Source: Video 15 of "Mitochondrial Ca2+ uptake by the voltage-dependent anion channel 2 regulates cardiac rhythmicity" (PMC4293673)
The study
The authors use zebrafish tremblor mutants, which lack a working heart-specific sodium-calcium exchanger (NCX1h) and so have a defect in removing calcium from heart muscle cells. They test how a synthetic compound, efsevin, and mitochondrial calcium-transport proteins affect the heartbeat. One of these proteins is VDAC2, a channel in the outer mitochondrial membrane.

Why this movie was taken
It belongs to a set on VDAC2 knockdown, alongside a wild-type embryo given the same morpholino and a tremblor embryo given the morpholino plus efsevin. Here a tremblor embryo, 2 days post fertilization, was injected with a morpholino (antisense oligonucleotide) against VDAC2; the caption mentions no efsevin. Single panel, apparently transmitted light, with no fluorescent marker mentioned. The file has 330 frames; no clock or scale bar is visible in the frames supplied, and frame interval and scale are not stated for this movie.

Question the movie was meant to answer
How does the heart of a tremblor embryo move when VDAC2 is knocked down and no efsevin is mentioned?

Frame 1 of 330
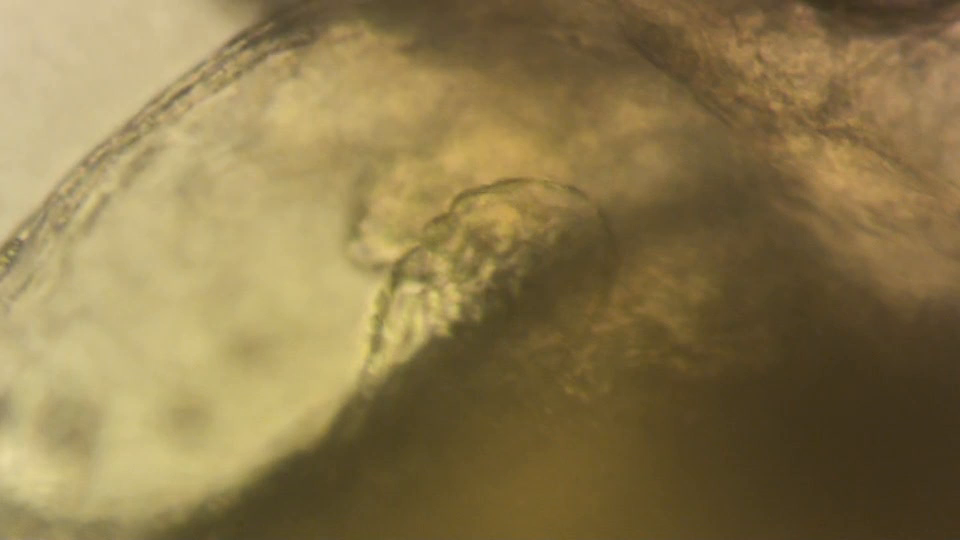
The heart of this 2-day zebrafish embryo is a two-chambered tube of thin muscle lined by endocardium, hanging in the fluid-filled pericardial space against the opaque yolk. Normally a pacemaker wave spreads from atrium to ventricle. In each cardiomyocyte, calcium enters, triggers further release from the sarcoplasmic reticulum and drives contraction; the reticulum's pump and NCX1h then clear it so the muscle relaxes. Without NCX1h, tremblor cells clear calcium poorly, and in earlier work their hearts fibrillate, with patches of muscle twitching out of step. Mitochondria offer another sink, and VDAC2 lets calcium cross their outer membrane. Knocking it down here tests how the mutant heart moves when that route is reduced and no efsevin is mentioned.

In this frame one chamber's thin wall is sharply focused, arching over the yolk and narrowing to a puckered attachment on it, probably the atrium near the inflow; the blurred lobe behind is probably the ventricle. The pericardial space looks widely distended, suggesting oedema, as expected when an embryo's heart pumps poorly, though morpholino toxicity could contribute. The indented, wrinkled wall might reflect local contraction or simply a stretched, underfilled chamber. One still cannot show whether the muscle is beating, fibrillating or quiet.

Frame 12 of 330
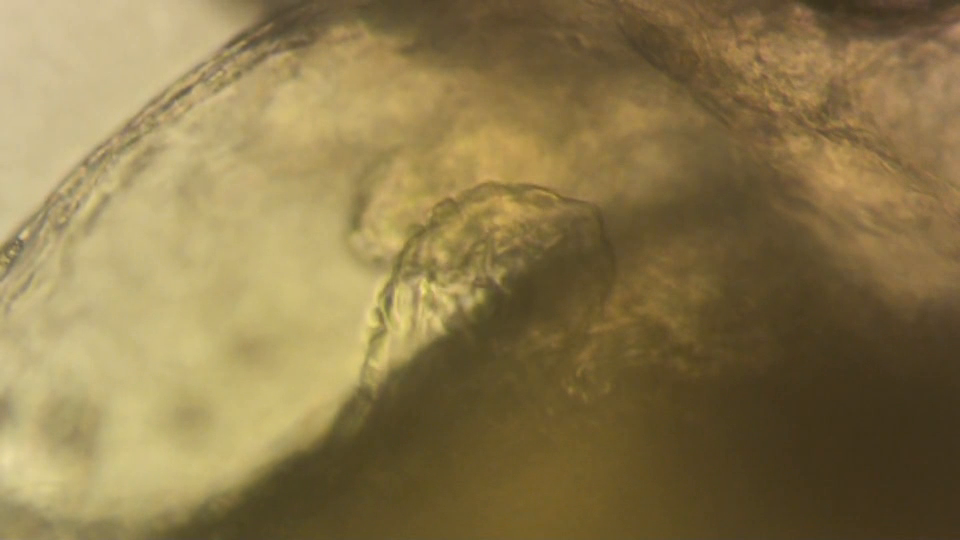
The heart muscle is active, but its sharply focused chamber, probably the atrium, does not shorten as one unit: the dent at the base of the dome relaxes while muscle on either side of it tightens. The dent fills into a convex slope through the middle of the interval. The wall nearest the attachment, which bulges slightly at first, draws inward over the second half. The far dome, smooth at first, becomes crinkled and flattened over the same frames, with an angular shoulder by the end. The pericardial wall and yolk stay put, so this is the heart's own movement.

Probably cells near the former dent are clearing calcium and relaxing as neighbours on both sides contract. That fits the patchy activity expected without NCX1h. Dent first and flank second could also be a slow wave heading for the attachment, and fluid pushed between regions could look similar; repeats will tell. The blurred lobe behind, probably the ventricle, hardly changes, so no coordinated ventricular beat is evident. The earlier dent now looks more like local contraction than fixed slackness.

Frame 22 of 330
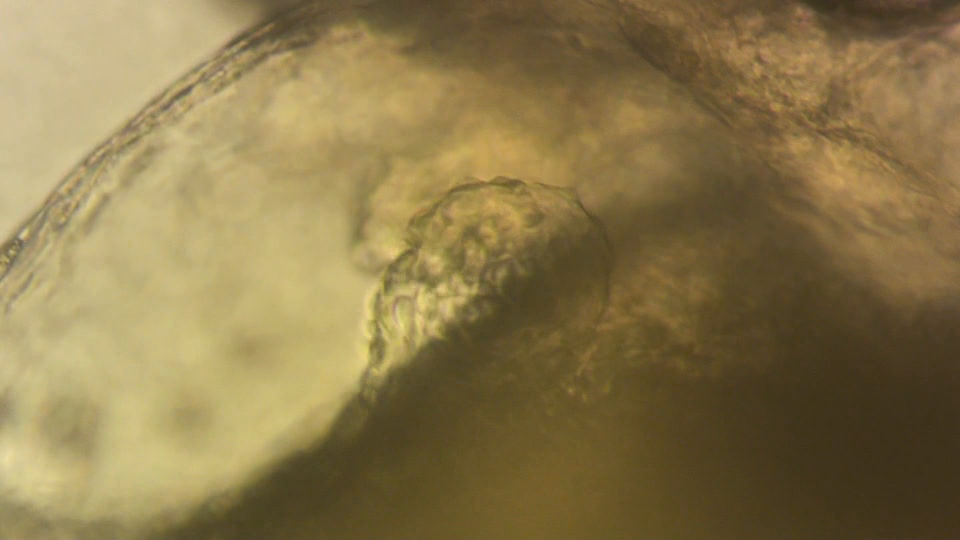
The chamber's muscle again trades contraction between regions, and this time the tightening passes from the far dome toward the attachment. The far dome is still drawn in at the start, and the crest sinks with it by the middle of the interval. The base of the dome then pinches into a notch that is a clear step by the end, by which time the crest has risen again and the angular far shoulder has rounded out. Meanwhile the flank nearest the attachment, narrow at the start, swells outward. Along the flank and lower dome, long folds break up into small rounded bumps, probably cardiomyocytes bulging as they shorten, although slack wall could also pucker this way.

The dent's return makes local, repeating contraction more likely than a one-off shift of fluid, and the dome-first order hints at a slow wave, though one pass does not exclude fibrillation. The chamber's overall outline shrinks little, so this activity probably ejects little blood. The blurred lobe behind, probably the ventricle, changes its edge only slightly, with no clear full beat. Reduced VDAC2 has therefore not visibly restored a coordinated beat so far.

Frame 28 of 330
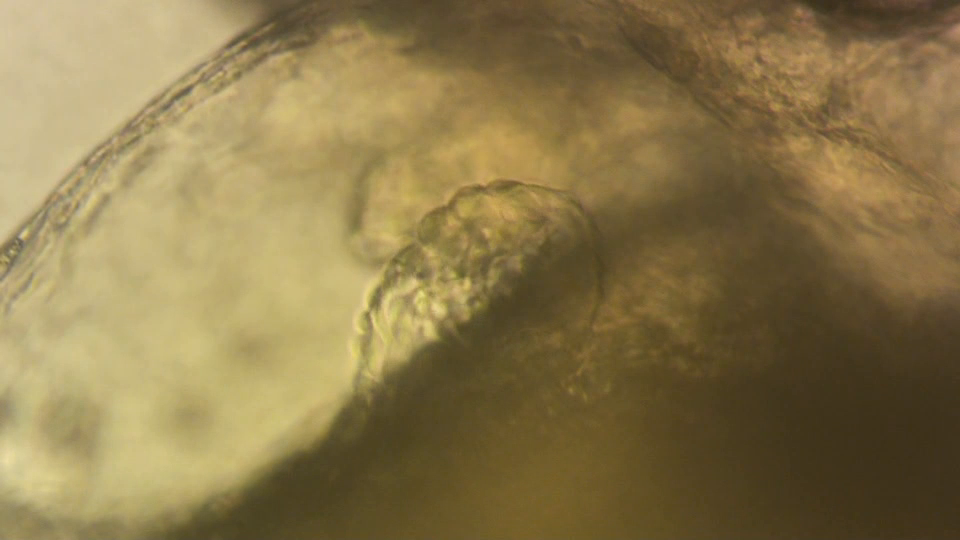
The flank muscle finishes a brief contraction and relaxes while the far dome tightens again. The upper flank is still drawn in early in the interval, just after the base of the dome pinched. The wall nearest the attachment then swells outward into a rounded bulge, mostly late. Over the same frames the dome draws in: the step at its base deepens, a second indentation appears higher up toward the crest from about two-thirds through, and the far edge moves clearly inward.

The flank therefore tightens after the dome did in the last interval, which fits contraction spreading toward the attachment and then starting again on the far dome, although two rounds are too few to exclude fibrillation. Because the flank bulges just as the far edge comes in, blood pushed back from the dome may be inflating it, which would be ineffective pumping. The probable ventricle's edge becomes a little rounder, but whether it contracts or merely fills or is displaced is unclear. No whole-chamber squeeze appears.

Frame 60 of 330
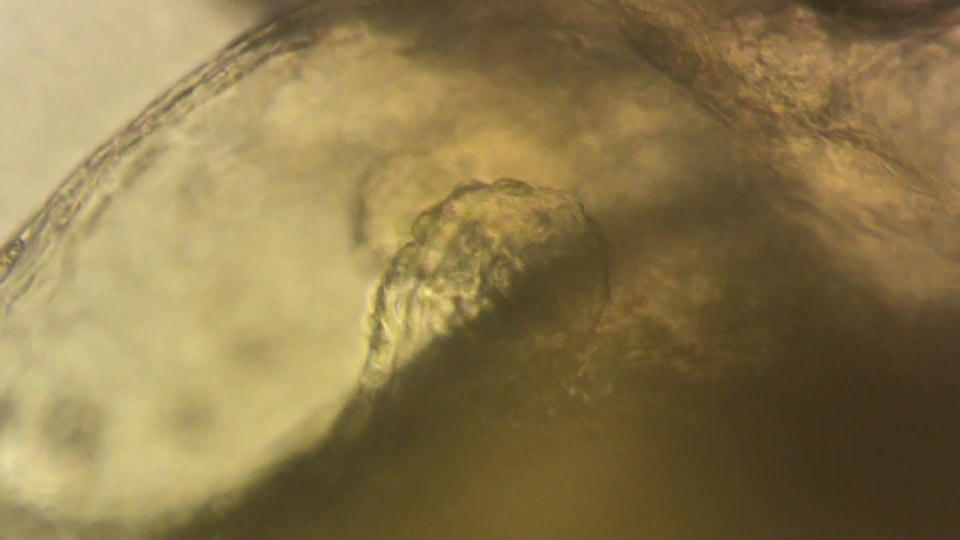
The chamber's muscle keeps cycling region by region, never tightening everywhere at once. The flank near the attachment first draws inward while the far dome fills to an angular shoulder. By mid-interval the flank has bulged out again and the step at the dome's base has smoothed into one convex contour, just as the dome puckers into scallops and its far slope drops. By the end the flank is drawn in once more with the far shoulder jutting outward.

Twice here the flank tightens roughly ten frames after the far dome, having bulged while the dome was tight. That favours a recurring, perhaps wave-like sequence from dome to flank over wholly random twitching. Still, the varying indentations fit patches of cardiomyocytes clearing calcium and recovering at different times, as expected without NCX1h. The opposite bulging of flank and far dome probably means blood is sloshing within the chamber rather than leaving it. The probable ventricle barely changes, so coordinated beating still shows no sign of rescue with VDAC2 reduced.

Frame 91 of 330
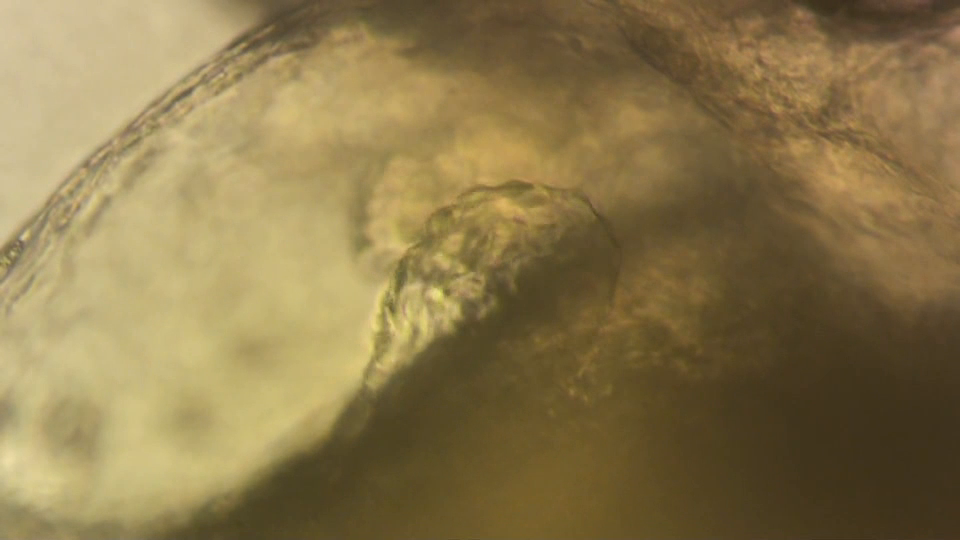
The chamber's muscle goes on contracting in patches, and the far dome again tightens before the flank. Early in the interval the far side draws in strongly while the flank near the attachment bulges. The dome then relaxes, its scalloped crest smoothing into a broad, even arc by mid-interval. Next the flank narrows beneath a step at the dome's base and partly refills as the crest flattens to an angular shoulder. By the end the flank is drawn in further than at the start and the far dome pushes outward.

Each flank contraction comes some ten frames after a tightening farther along the dome, although the first is deep and the second slight, so the rounds are not equal. Regions probably recover from calcium load at different times, as expected without NCX1h. The opposite movements of flank and far dome fit blood being displaced within the chamber. The probable ventricle's edge shifts only slightly, perhaps passively, so VDAC2 knockdown shows no restored coordinated beat.

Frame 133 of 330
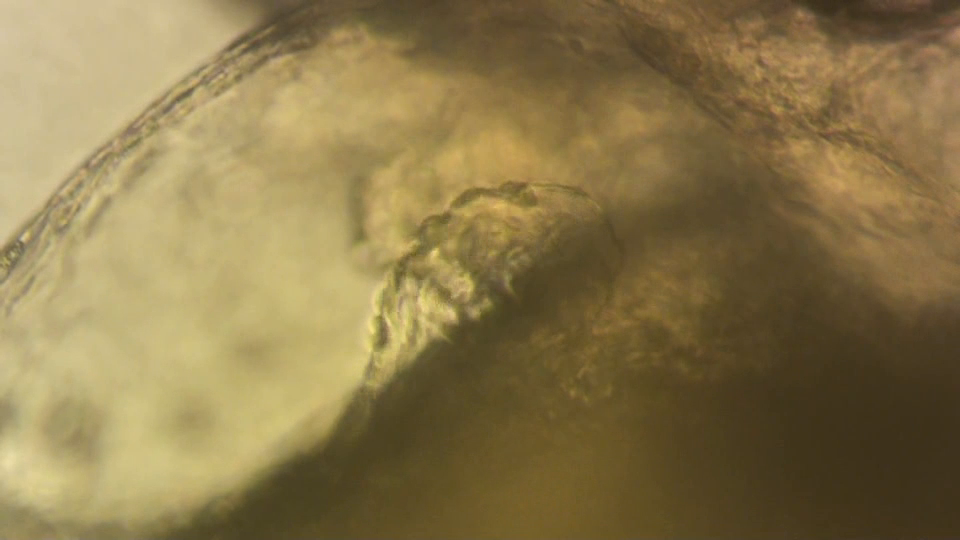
The flank muscle contracts, relaxes and contracts again, and activity then gathers in the near slope of the dome. Flank and near slope draw in together at the start. The flank near the attachment then swings outward by a third of the way through, one of its widest excursions so far, and draws in again soon after. For the rest of the interval the flank moves little while the crest smooths into an arc. By the end the near slope is a flattened, oblique wall with thick, dark bumps, probably cardiomyocytes bunching as they shorten, though slack wall could also fold this way, and the far crest stays extended.

A drawn-in stretch between two fuller ones fits neighbouring cells being at different stages of calcium release and clearance, as expected without NCX1h. A narrow travelling band of contraction could look the same at one moment, but the far dome moves little here, so no clear dome-to-flank order can be followed. The probable ventricle's edge shifts only slightly, perhaps passively, and no whole-chamber squeeze appears, so uncoordinated activity persists with VDAC2 reduced.

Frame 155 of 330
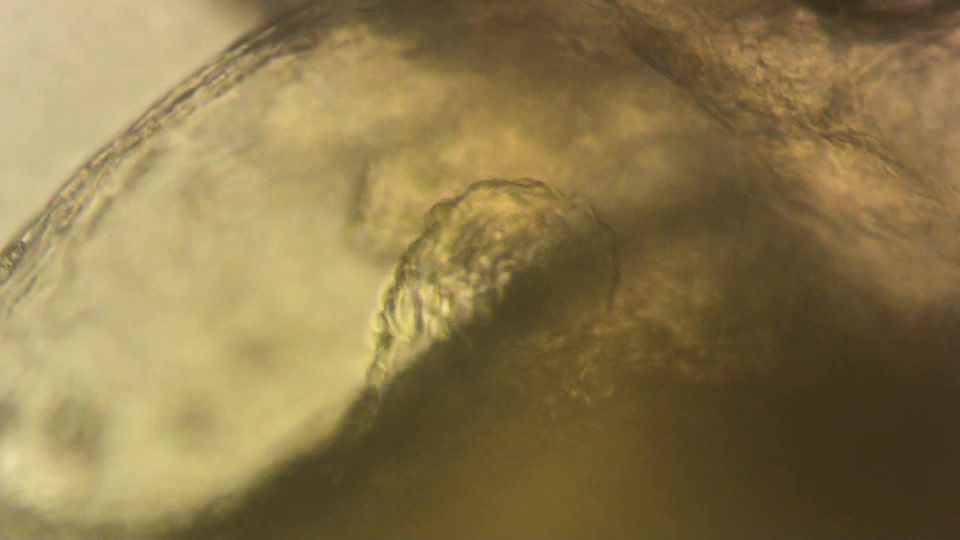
The chamber's muscle now alternates between the dome's two sides. The near slope, drawn in at the start, fills into a convex wall, and the flank by the attachment swells with it, while the far dome puckers and slopes down by mid-interval. The near slope then steps inward again as the far shoulder smooths and extends. By the end the relation has flipped once more: the near slope is full, the far slope is crinkled and drawn in, and the flank has tightened.

Nearly two rounds of this exchange make the activity look repetitive, although the exact position of the steps varies. The far dome tightens first, then the near slope, then the flank, which fits a wave travelling toward the attachment; neighbouring territories releasing and clearing calcium out of phase could also do this, and blood pushed from the tightening side may passively inflate the other. The probable ventricle now moves too: over the last few frames its free lower end begins to shift and its outer rim pushes outward. This could be its own contraction or a pull from the near slope filling beside it. It is not a coordinated beat.

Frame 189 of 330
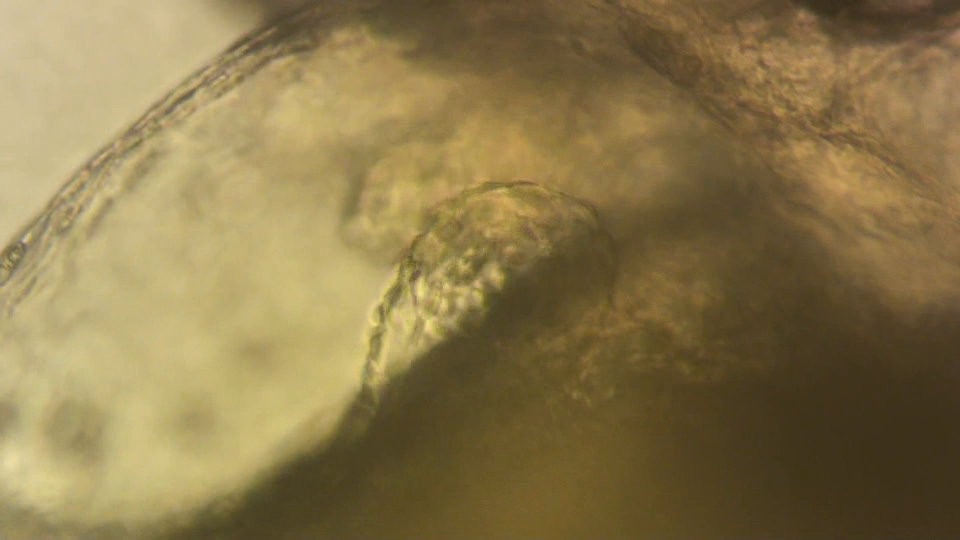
The probable ventricle changes posture early in this interval and keeps the new shape. Within the first few frames its free lower end lifts and its outer rim pushes outward, by roughly a twentieth of the focused chamber's length. It slips partly back once, about a third of the way through, then settles with its internal folds more distinct. A held change like this is not a beat. It might be a sustained contraction, a change in filling, or a tilt imposed by the beating neighbour; the surroundings do not shift with it.

The focused chamber keeps trading contraction between regions. The dome tightens first: its crest puckers and flattens and its far slope is crinkled while the near slope is full. The dome then relaxes into a smoother arc by just past mid-interval as the flank and near slope draw into a straighter, oblique wall with compact bumps, probably bunched cardiomyocytes. By the end the flank has partly refilled and the far slope is edging inward again. The dome-then-flank order therefore returns. Out-of-phase contraction persists with VDAC2 reduced, as expected without NCX1h, though the wall's motion alone cannot show how its calcium is handled.

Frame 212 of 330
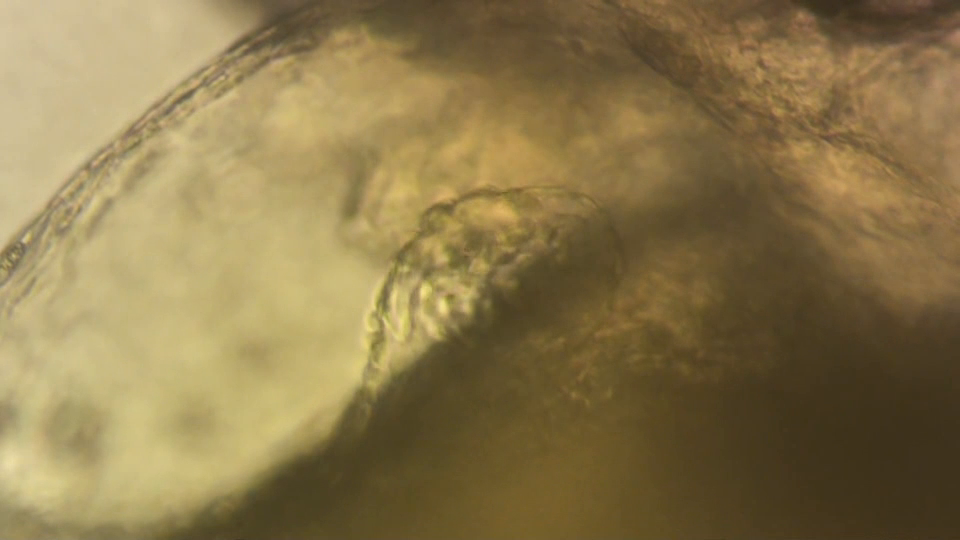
The chamber's muscle runs through about one and a half more rounds of regional contraction. The flank relaxes and fills while the crest puckers into scallops. The flank and near slope then draw in beneath a sharp step at the dome's base, as the crest smooths and the far shoulder extends. Over the last third the step disappears and the flank fills again, its compact bumps opening into long folds. This reversal supports the idea that the bumps are bunched, shortened cardiomyocytes, although slack wall remains possible.

The second refilling differs from the first: the crest flattens with only small bumps on its near side, and the far shoulder stays thin and extended. Recurring excitation therefore probably meets cells at different stages of calcium recovery, as expected without NCX1h, so successive rounds vary; a circulating wave could also do this. The probable ventricle keeps its lifted posture but jerks briefly, its upper rim dropping just as the flank begins to refill. The shared timing suggests that it is being tugged, though a weak twitch of its own is possible. No coordinated beat appears with VDAC2 reduced.

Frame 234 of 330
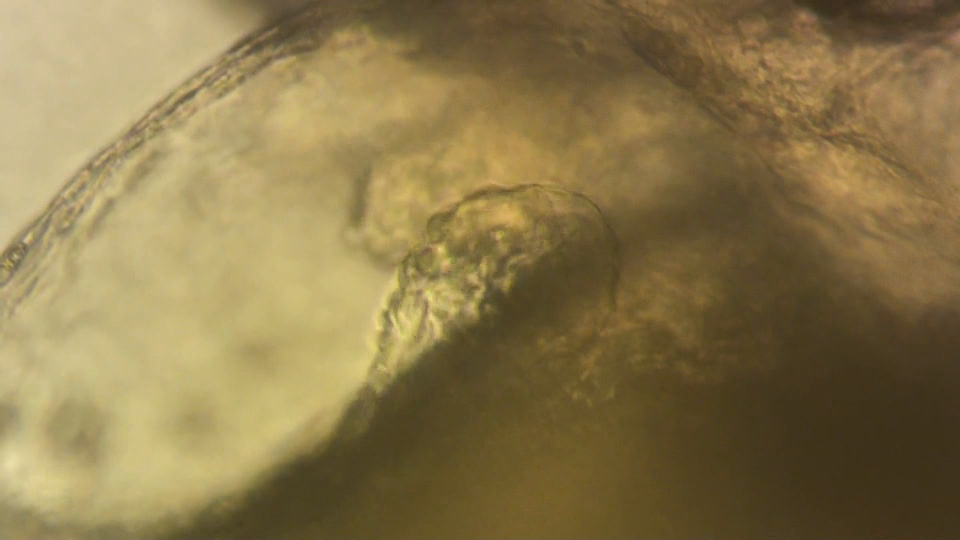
The chamber's muscle completes another round of regional contraction and starts the next. The flank and near slope draw in first, their long folds crumpling into compact bumps beneath a step at the dome's base. The flank then refills and its folds reopen by just past mid-interval, as the crest flattens. The crest puckers into scallops while the flank is still full. By the end the flank has drawn in again under a smoother crest, with the far shoulder thin and extended.

Flank contraction therefore recurs after roughly the same gap as in the last interval, suggesting a repeating or circulating wave more than random twitching. Territories still peak at different times, probably because cells without NCX1h recover from calcium release unevenly. The probable ventricle's edge ends rounder and more distinct; it may be filling, being displaced or twitching weakly, but a focus shift could contribute. No whole-chamber squeeze appears, so VDAC2 knockdown still shows no rescue.

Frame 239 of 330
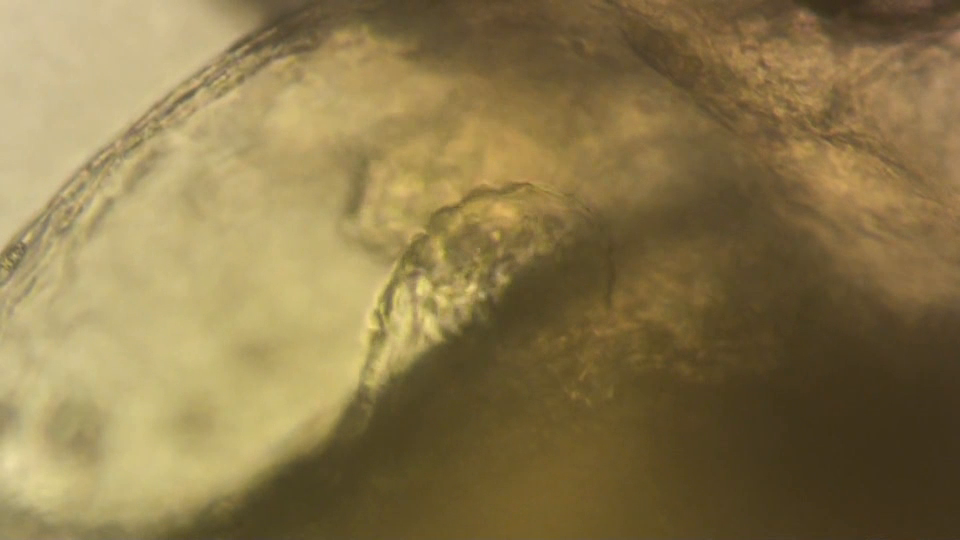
The flank and near slope are relaxing while the far dome begins to tighten, and this half-round unfolds smoothly over a few consecutive frames. The flank swells outward, its compact bumps opening into long folds and the step at the dome's base shrinking toward a convex contour. At the same time the far shoulder, thin and arched as this starts, slopes inward and its outline grows fainter, while the crest becomes more uneven.

The steady exchange looks more like an ordered regional sequence than random twitching. Flank cells have probably lowered their calcium enough to lengthen while far-dome cells are still raising theirs. Because both movements run together, blood pushed from the dome probably also helps inflate the flank. A travelling wave or separate out-of-phase territories both remain possible. The probable ventricle's upper rim lifts in the last frames, together with the flank's swelling, so it is probably being carried along. With VDAC2 reduced the mutant heart still shows no coordinated beat.

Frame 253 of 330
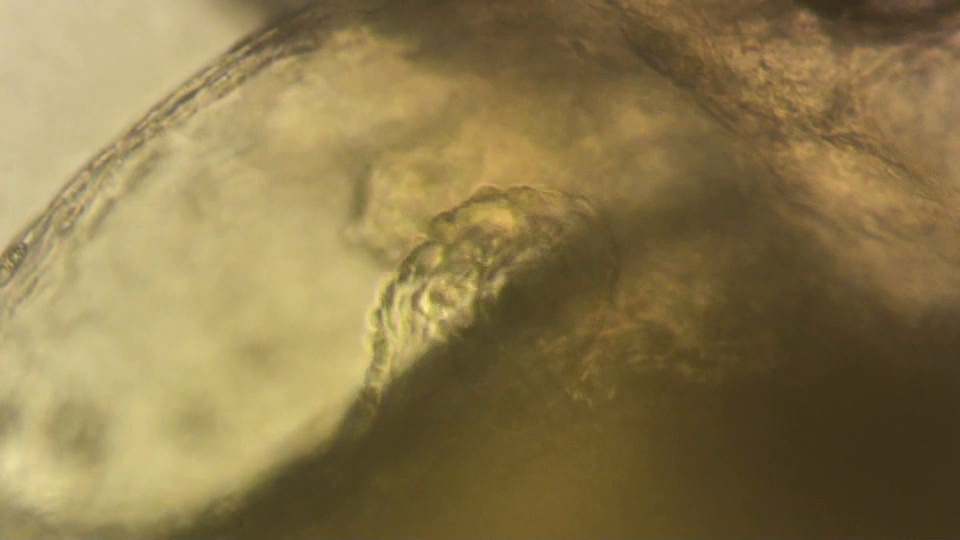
The flank swells fully, draws in briefly and partly refills, while the far dome relaxes and the crest contracts. The flank and near slope form one convex contour by about a third of the way through, as the far shoulder, sloping inward at the start, re-extends into a thin arch. The flank then tightens for a few frames around the middle, having swelled while the far dome was tight. Oblique folds spread across the crest as a step opens on the near slope. By the end the crest is scalloped and the far shoulder fainter, while the flank is rounded again with long curved folds.

This flank contraction is shallower than the last and overlaps with the crest's, so the wall is not following one fixed sequence. Probably the crest was excited while flank cells were still shortening or recovering; a circulating wave meeting muscle at different stages of recovery could also do this. The probable ventricle holds its posture, so coordinated beating remains absent.

